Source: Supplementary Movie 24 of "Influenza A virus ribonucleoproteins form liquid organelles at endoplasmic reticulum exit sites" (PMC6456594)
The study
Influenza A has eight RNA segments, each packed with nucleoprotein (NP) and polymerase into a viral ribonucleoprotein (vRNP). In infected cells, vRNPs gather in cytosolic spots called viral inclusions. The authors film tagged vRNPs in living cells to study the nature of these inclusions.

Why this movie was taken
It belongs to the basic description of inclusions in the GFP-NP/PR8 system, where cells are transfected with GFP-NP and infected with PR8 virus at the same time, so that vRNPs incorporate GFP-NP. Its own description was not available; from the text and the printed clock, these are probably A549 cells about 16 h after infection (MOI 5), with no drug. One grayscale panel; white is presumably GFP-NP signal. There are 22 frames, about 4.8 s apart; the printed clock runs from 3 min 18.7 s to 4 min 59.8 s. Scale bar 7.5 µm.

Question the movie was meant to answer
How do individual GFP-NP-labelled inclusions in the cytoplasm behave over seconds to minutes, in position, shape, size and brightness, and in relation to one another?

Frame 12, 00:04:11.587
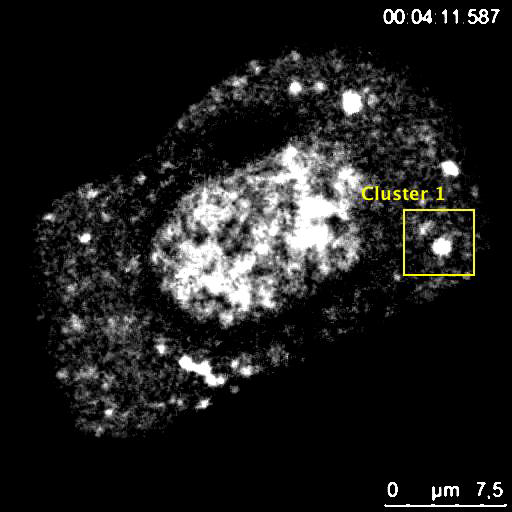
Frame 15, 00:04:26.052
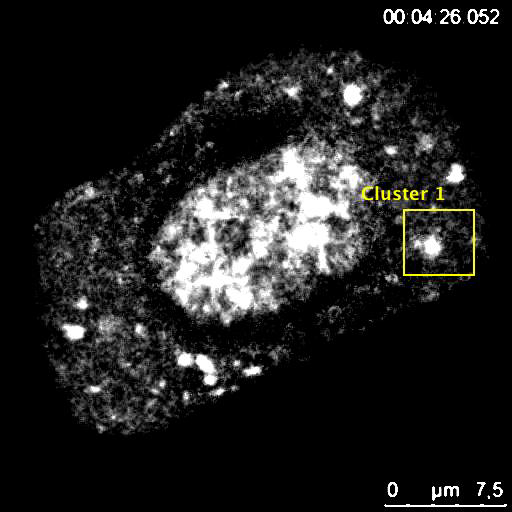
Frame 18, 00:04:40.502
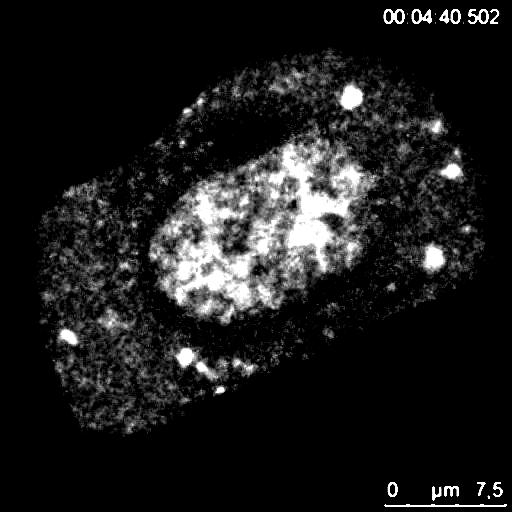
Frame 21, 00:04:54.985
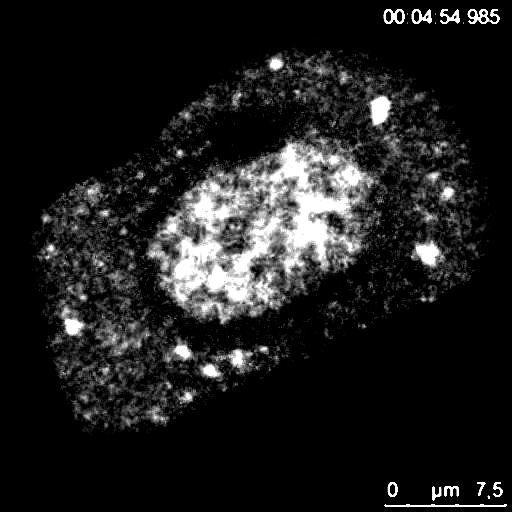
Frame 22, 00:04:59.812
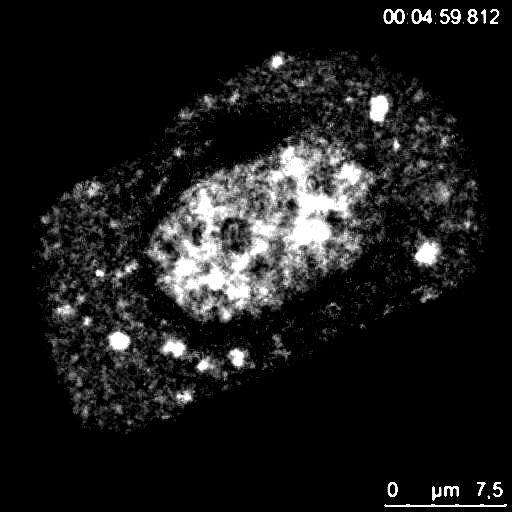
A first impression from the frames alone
Inclusions far apart step in the same rotational sense around the nucleus in one interval. Seen: between 4:45 and 4:50 the Cluster 2 inclusion steps about 1.8 µm, almost exactly tangential to the nucleus. In the same interval the edge inclusion, which had stayed within roughly 0.5 µm for about ten frames, steps about 1.4 µm. Cluster 1 shifts about 0.8 µm, the spot between them about 0.5 µm, and the inclusion on the opposite side about 0.5 µm. By eye, each move has a clockwise component around the nucleus. The NP pattern in the nucleus does not visibly rotate, and Cluster 2 then stops. Unequal step sizes argue against stage drift. Inference: a brief shear of the cytoplasm, or a slip of a shared microtubule or ER network, may carry many inclusions at once, so the jumps need not be independent motor runs. With only about five objects and one interval, coincidence is quite possible.

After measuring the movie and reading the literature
Two viral droplets jump the same way round
In one five-second gap, in one cell, five of five named influenza droplets shifted clockwise round the nucleus, but only two jumped far while one lying between them barely turned, so the cell interior did not turn as a whole; why the two jumped together is untested.

What cannot be tested comes first: this movie has one channel, so whether microtubules or ER moved with the inclusions is unknown, and the interval was picked by eye in one cell.

Influenza inclusions are droplets of viral ribonucleoprotein that jiggle, merge and sometimes run across the cytoplasm. The first reader saw several shift clockwise round the nucleus within 4.8 s and suggested something shared carried them.

The observation holds for five of five named inclusions, and seven of seven that I hand-linked: Cluster 2 moved 1.86 µm clockwise, the edge inclusion 1.33, Cluster 1 0.62, the opposite-side inclusion 0.55, and three others about 0.12, near the measuring limit. Shuffling each track in time gives a movie-wide p of 0.002. Unsupervised linking is less kind: 4 of 6 to 9 of 11 objects clockwise, p 0.016 to 0.145, and it never recovered the edge inclusion's jump. A small spot I had left out moved slightly the other way. The nucleus neither shifts nor turns clockwise, so stage drift is out.

A shear of the whole cytoplasm should move neighbours together. The spot lying between the two large jumpers turned 0.6 degrees while they turned 10.3 and 6.1; it is faint and tracked for only three frames. The lower-left and bottom inclusions turned under one degree. One common rotation leaves errors up to 1.3 µm. Without the two jumpers nothing is unusual (p 0.47). Across other intervals there is no shared tangential motion over all pairs, though the two jumpers alone still correlate at 0.47, which I did not test. Reading flow from the dim cytoplasm failed its control and says nothing.

No comparable event appears in 0 of 3 other movies tested, but inclusions there move far less. Movie 3 is too crowded to link.

My reading is two near-simultaneous separate runs plus jitter, about 60%. A partial slip of shared microtubules or ER remains open at about 25%, because the two largest jumps came together. Mislinking is about 8%, whole-cell shear about 5%, instrument artefact about 2%. None of these causes is shown.

The source paper's figure from this movie shows small material exchange at three inclusions in earlier frames, and its text describes long-distance travel and loss of fusion and fission with nocodazole. The nearest paper I opened reports occasional saltatory runs of single inclusions. What is left as new is one unreplicated coincidence. Faster imaging with labelled microtubules and ER would decide.

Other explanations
1. Slip of part of the shared microtubules or ER, carrying A, C and perhaps B and D but not H, E or I; about 25%. For: simultaneity, p 0.002, A-C correlation 0.77 with and 0.47 without this interval. Against: H barely turns; no persistent coupling over all pairs; not seen in 3 other movies. Not testable here. 
2. Whole-cytoplasm rotation or shear; about 5%. Against: H, E, I turn under 1 degree, angular steps span 0.6-10.3 degrees, a common rotation of 3.5 degrees leaves residuals from +1.28 (A) to -0.61 µm (H). The cytoplasm-texture test failed its control for this frame pair: 6 injected degrees read as -1 and 3 as 1, so it counts for neither side. 
3. Stage drift, scan distortion or focus jump; about 2%. Against: nucleus fixed, correlation 0.94; A's summed signal 117 to 129 (clipped display values). 
4. Mislinked identities, mainly C; about 8%. For: unsupervised linking never recovered C's jump and C's signal reads 74, 63, 62, 54 over frames 19-22. Against: one sensible partner each for A and C, and no spot remains at either old place.

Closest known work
Nearest opened: PMC10695400 (keyword passages): inclusions/Rab11a endosomes show mostly confined motion with occasional fast saltatory runs, quantified by MSD. Same: single jumps. Left as new: only that several inclusions shifted the same way in one interval, once, in one cell. 
PMC10154025 (opened, passages): GFP-NP inclusions 'highly stochastic', long displacement; no cross-inclusion test in those passages. PMC6946661 (opened, passages): Rab11A and vRNP speed, stalling and drug effects; nothing on coordinated motion found. PMC13015778 (opened, passages): model of cargo moving with sliding microtubules, nearest to rival 1 but other cargo. PMC6125338 (opened, passages): vesicle fluctuations in fibroblasts, single-particle statistics. PMC7759381 (abstract only): co-movement of microtubules, ER and organelles in frog egg extract. PMC3120830 (abstract only): vRNP puncta move fast and intermittently along microtubules in both directions.

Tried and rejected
Nuclear registration and rotation: no motion, injected control recovered. Cytoplasm texture: peaks at zero for the annulus and sectors, but the realistic injected-shift control failed for 19-20, so not used. Radial and x/y coherence: nothing significant family-wise; y has a pointwise p of 0.013 only. Persistent coupling over all pairs: none. Unsupervised linking: same interval, weaker p, C's jump not recovered. The first registration script failed and was rerun. Frame 21 to 22, missing from the first table, was added in a check: small steps of both signs except E at +0.55 µm. Not done: injected control in Movies 7, 8, 25; independent blind relinking by a second person.

